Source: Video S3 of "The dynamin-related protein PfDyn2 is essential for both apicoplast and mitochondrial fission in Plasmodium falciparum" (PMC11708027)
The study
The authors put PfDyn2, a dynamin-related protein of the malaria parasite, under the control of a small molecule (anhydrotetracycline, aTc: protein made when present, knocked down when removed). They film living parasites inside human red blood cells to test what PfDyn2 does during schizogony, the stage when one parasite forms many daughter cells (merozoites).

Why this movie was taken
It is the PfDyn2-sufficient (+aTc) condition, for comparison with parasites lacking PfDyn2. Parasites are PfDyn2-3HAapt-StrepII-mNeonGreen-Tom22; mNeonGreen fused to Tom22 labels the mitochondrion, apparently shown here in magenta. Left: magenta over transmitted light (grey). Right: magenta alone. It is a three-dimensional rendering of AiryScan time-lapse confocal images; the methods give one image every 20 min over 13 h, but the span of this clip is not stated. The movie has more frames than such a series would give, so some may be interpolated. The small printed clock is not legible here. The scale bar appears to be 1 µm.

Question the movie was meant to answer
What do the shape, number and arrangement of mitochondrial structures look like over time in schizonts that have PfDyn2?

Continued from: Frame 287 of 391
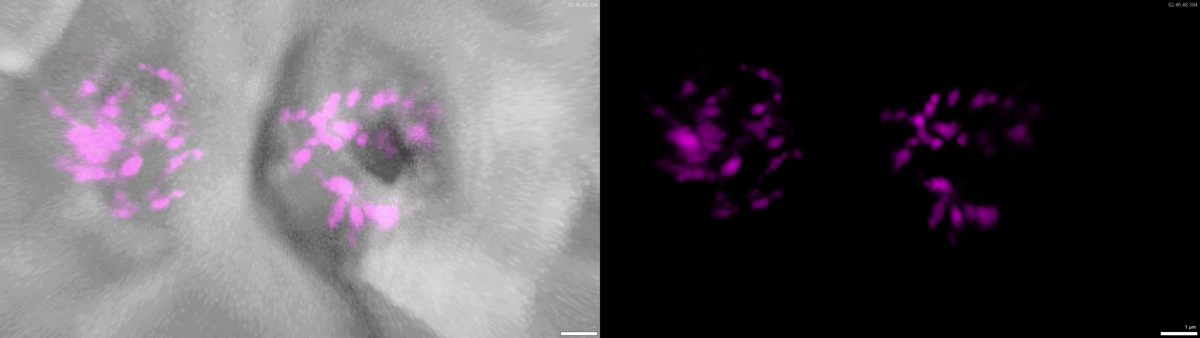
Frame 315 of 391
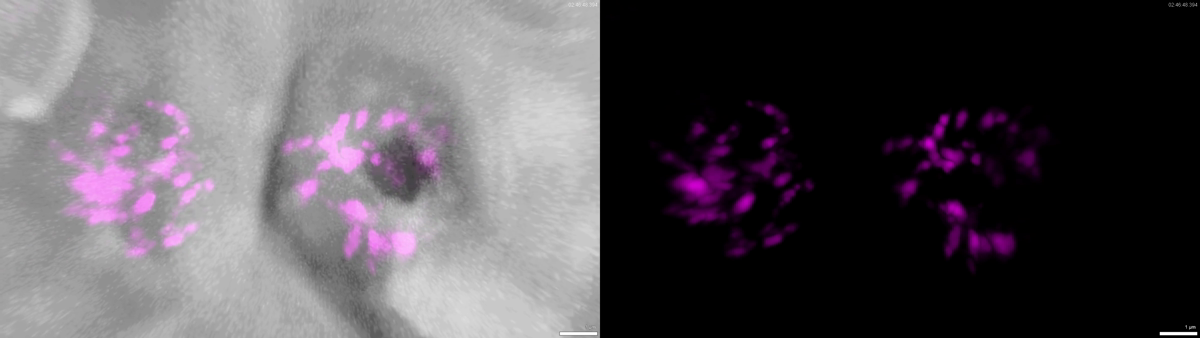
The mitochondria do not visibly remodel here: both parasites keep the same pieces while the view turns slightly, so this is still one biological time point.

The turn supports division of the left-hand parasite's outlying branches. Its bright oval beside the dense cluster stays clear of its neighbours, as do most of the small ovals around the ring, so these gaps are not accidents of one viewing angle. Such pieces are good candidates for single-merozoite portions. The upper ring is less certain, because its ovals still follow one another in a curved chain that could share dim necks. The dense cluster remains overlapping lobes and stacked bars, which may be undivided mitochondrion or separate pieces lying at different depths.

In the right-hand parasite, the petal I called nearly free now merges with the neighbouring lower block in projection, so its separation remains uncertain. The star's arms still meet, while the small ovals above the vacuole stay distinct. Neither parasite is clearly ahead: the left-hand one has more small ovals but keeps more than half of its Tom22 area in one cluster, whereas the right-hand one has no piece holding much more than a third. PfDyn2's action remains unseen.

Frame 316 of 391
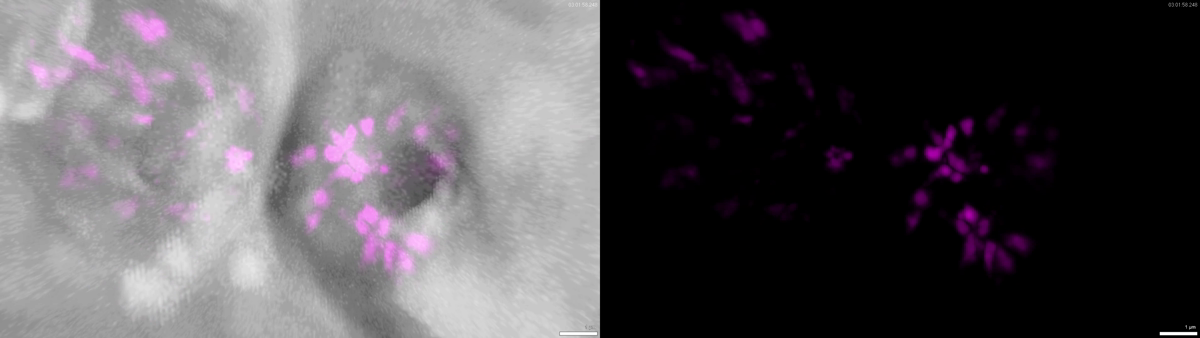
The left-hand parasite has probably ruptured its red cell and released its merozoites, which would carry their mitochondrial portions with them. In one step of about 15 minutes, its compact ring and dense cluster give way to dimmer Tom22 pieces scattered over a wider, irregular area, some well beyond the old outline. Rounded, bright bodies also appear nearby and could be merozoites, though not all carry clear Tom22 signal. Rotation alone would not spread the pieces so far. Swelling or drift remains possible, because the rupture itself was not captured. The scatter suggests the dense cluster was largely divided by now, although a few larger pieces and a tight rosette beside the neighbouring cell could be several merozoites lying together.

The right-hand parasite stays intact around its vacuole, and its division has progressed: the lower cap now resolves into similar-sized ovals, and the star's trunk into closely packed lobes, some still touching. PfDyn2's action remains inferred.

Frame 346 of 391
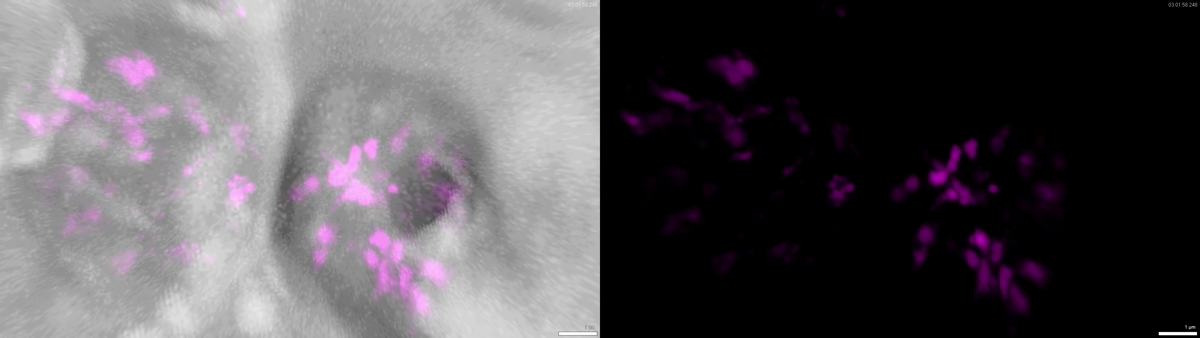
The mitochondria do not visibly remodel here: both parasites keep the same pieces while the view turns slightly, so this is still one biological time point.

The turn supports nearly complete parcelling in the right-hand parasite's lower cap, where Tom22 still outlines similar-sized ovals with dark slits between several of them. The upper trunk is less certain. In the overlay, the seam between its lobes closes with the turn and a tapered tail remains, so some mitochondrion there may still be joined. The two ovals on the side away from the vacuole still nearly touch, and could be recent fission products or share a dim neck.

In the left-hand parasite, the pieces stay widely scattered and the rosette keeps its separate spots, which fits release of divided mitochondria in merozoites. The rounded bright bodies I suggested might be merozoites persist and are about 1 µm across, a fitting size, but they slide toward the edge of the view and show no clear Tom22, so they support rupture only weakly. PfDyn2's action remains inferred.

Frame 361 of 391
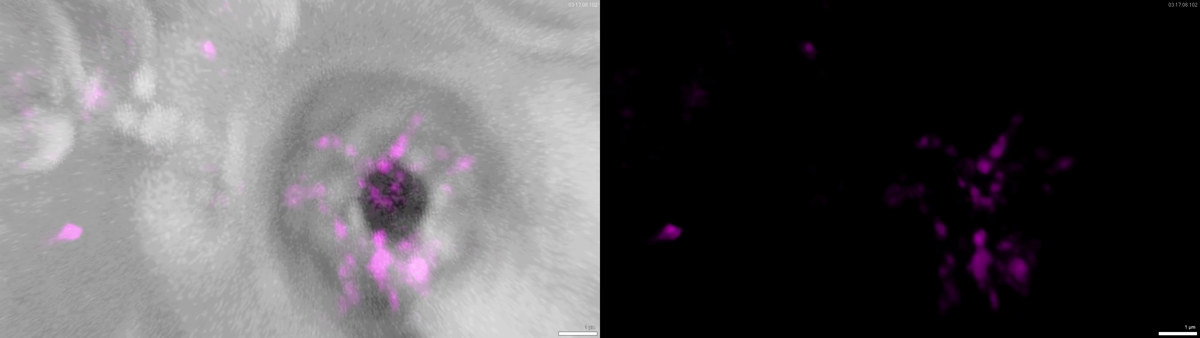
The left-hand schizont has very probably ruptured and its merozoites have dispersed, each presumably carrying its own mitochondrion. In one step of about 15 minutes, its body and most of its Tom22 pieces vanish, leaving two isolated compact spots, faint signal near other cells and a new group of bright, rounded, merozoite-sized bodies. Drift out of view could contribute, but the loss of the parasite itself, while its neighbour stays in place, makes egress far more likely than my last note allowed. The isolated spots could be single merozoites, though their outlines are not resolved.

The right-hand parasite is still inside its red cell but has become rounder, with pale bodies arranged around a dark, compact, probably pigment-filled vacuole that now lies at the centre. In other work, rounding of the parasite's vacuole comes shortly before rupture [PMC11731718], so this schizont may be close to egress. Small Tom22 beads surround and overlie the dark vacuole, as expected for portions shared among peripheral merozoites. The lower ovals, however, now appear as a stout body with a neck and tail beside a bright lobe, so I was too confident that this cap was nearly parcelled. A new viewing angle could stack separate pieces. Nothing remodels after the step, and PfDyn2's action remains inferred.

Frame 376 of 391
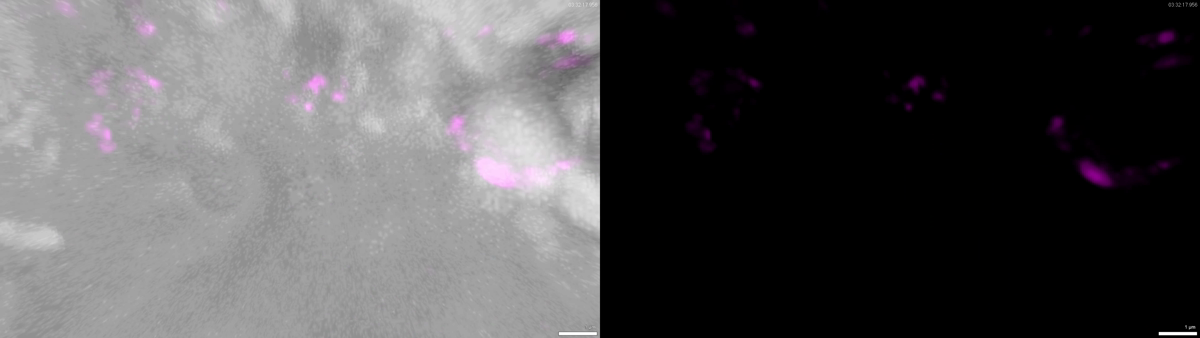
The right-hand schizont has probably ruptured and released its merozoites as well. In one step of about 15 minutes by the printed clock, its rounded body, red cell outline, dark vacuole and surrounding Tom22 beads all disappear, as expected if its rounding was the prelude to egress. *P. falciparum* egress is known to be explosive, so it could easily fall between two time points. Small Tom22 pieces now lie in loose groups, one a tight set of three or four spots, as expected if merozoites disperse with separate mitochondria. Their outlines are unresolved, so neither their parent schizont nor one mitochondrion per merozoite can be confirmed.

The surrounding red cells have changed too, and no released pigment body is visible, so cells may instead have shifted out of view. The large Tom22 lobe curving with beads around a bright, rounded body probably belongs to another parasite. Whether the right-hand parasite's necked body was cut before release, and whether PfDyn2 did it, remains unseen.

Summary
Each schizont builds many merozoites around one branched mitochondrion, which must be divided so that every daughter inherits a portion. The printed clock advances about 15 min per step, from 0:15 to 3:32; the slow motion between steps is the rendering turning. At 0:15, Tom22 outlined looped, connected networks. By 1:00 these had become fingers and forks, and soon afterwards arms fanned from a central body, resembling the cartwheel known from other work. From about 1:46 both parasites broke into shorter lobes, rods and beaded chains, some apparently separate. By 2:47 the left-hand parasite had many small, spaced ovals plus one dense cluster that still held over half of its projected Tom22 area, while the right-hand parasite had a dozen or so pieces and a still-branched trunk. The left-hand pieces scattered at 3:02 and were mostly gone by 3:17, when the right-hand parasite had rounded up around a central dark vacuole. It disappeared by 3:32, leaving small Tom22 groups in the field. Egress is probable for both, but neither rupture was captured, and movement out of view remains possible.

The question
Partly answered. With PfDyn2 available, mitochondria go from a few large branched networks (frame 1), through fingers and radiating arms (103, 107), to shorter, partly separated pieces (196) and many small ovals around the parasite (287). The largest continuous body falls from over nine tenths of the Tom22 area to about half or less. Small, dispersed pieces follow (316, 376). In the companion movie without aTc, Tom22 instead stays in one clump holding nearly nine tenths or more of its area up to rupture, and then remains beside the pigment body while most merozoite-like bodies around it show none. That contrast fits a need for PfDyn2 in division, although neither movie shows PfDyn2 at a cut. Exact numbers, complete separation and one mitochondrion per merozoite are not established, because of overlap, coarse sampling and unlabelled merozoites. Tom22 also dims to about a third to a half by 2:47, perhaps by bleaching, which could hide thin necks.

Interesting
1. *Stepwise division that ends close to egress.* The left-hand parasite's largest continuous body fell from about 86% of its Tom22 area at 1:31 to about half at 1:46; its typical piece shrank about threefold between 2:31 and 2:47, and the last cluster came apart only as the pieces scattered at 3:02. Final cuts may be tied to the end of segmentation, consistent with mitochondria being divided only in fully segmented schizonts in other work [PMC7302870]. Moderate confidence, from one parasite, partly at the edge of the view. Test: image every 1–2 min with a plasma membrane marker, and block egress to see whether division still finishes.

2. *Uneven division within one schizont.* Separate ovals coexisted with a dense cluster in the left-hand parasite (287) and with joined arms in the right-hand one. Cuts may follow each daughter's local progress instead of one cell-wide signal. Low to moderate confidence, since overlap can mimic joined branches. Test: volume electron microscopy of staged schizonts, or photobleaching one lobe to test continuity.

3. *Beaded branches before separation.* A beaded rod (255) was replaced by two ovals (256). Constrictions may mark future cuts, although early beads (54) did not persist as separate pieces. Low confidence. Test: fast imaging of tagged PfDyn2 with outer-membrane and matrix markers, with and without aTc.

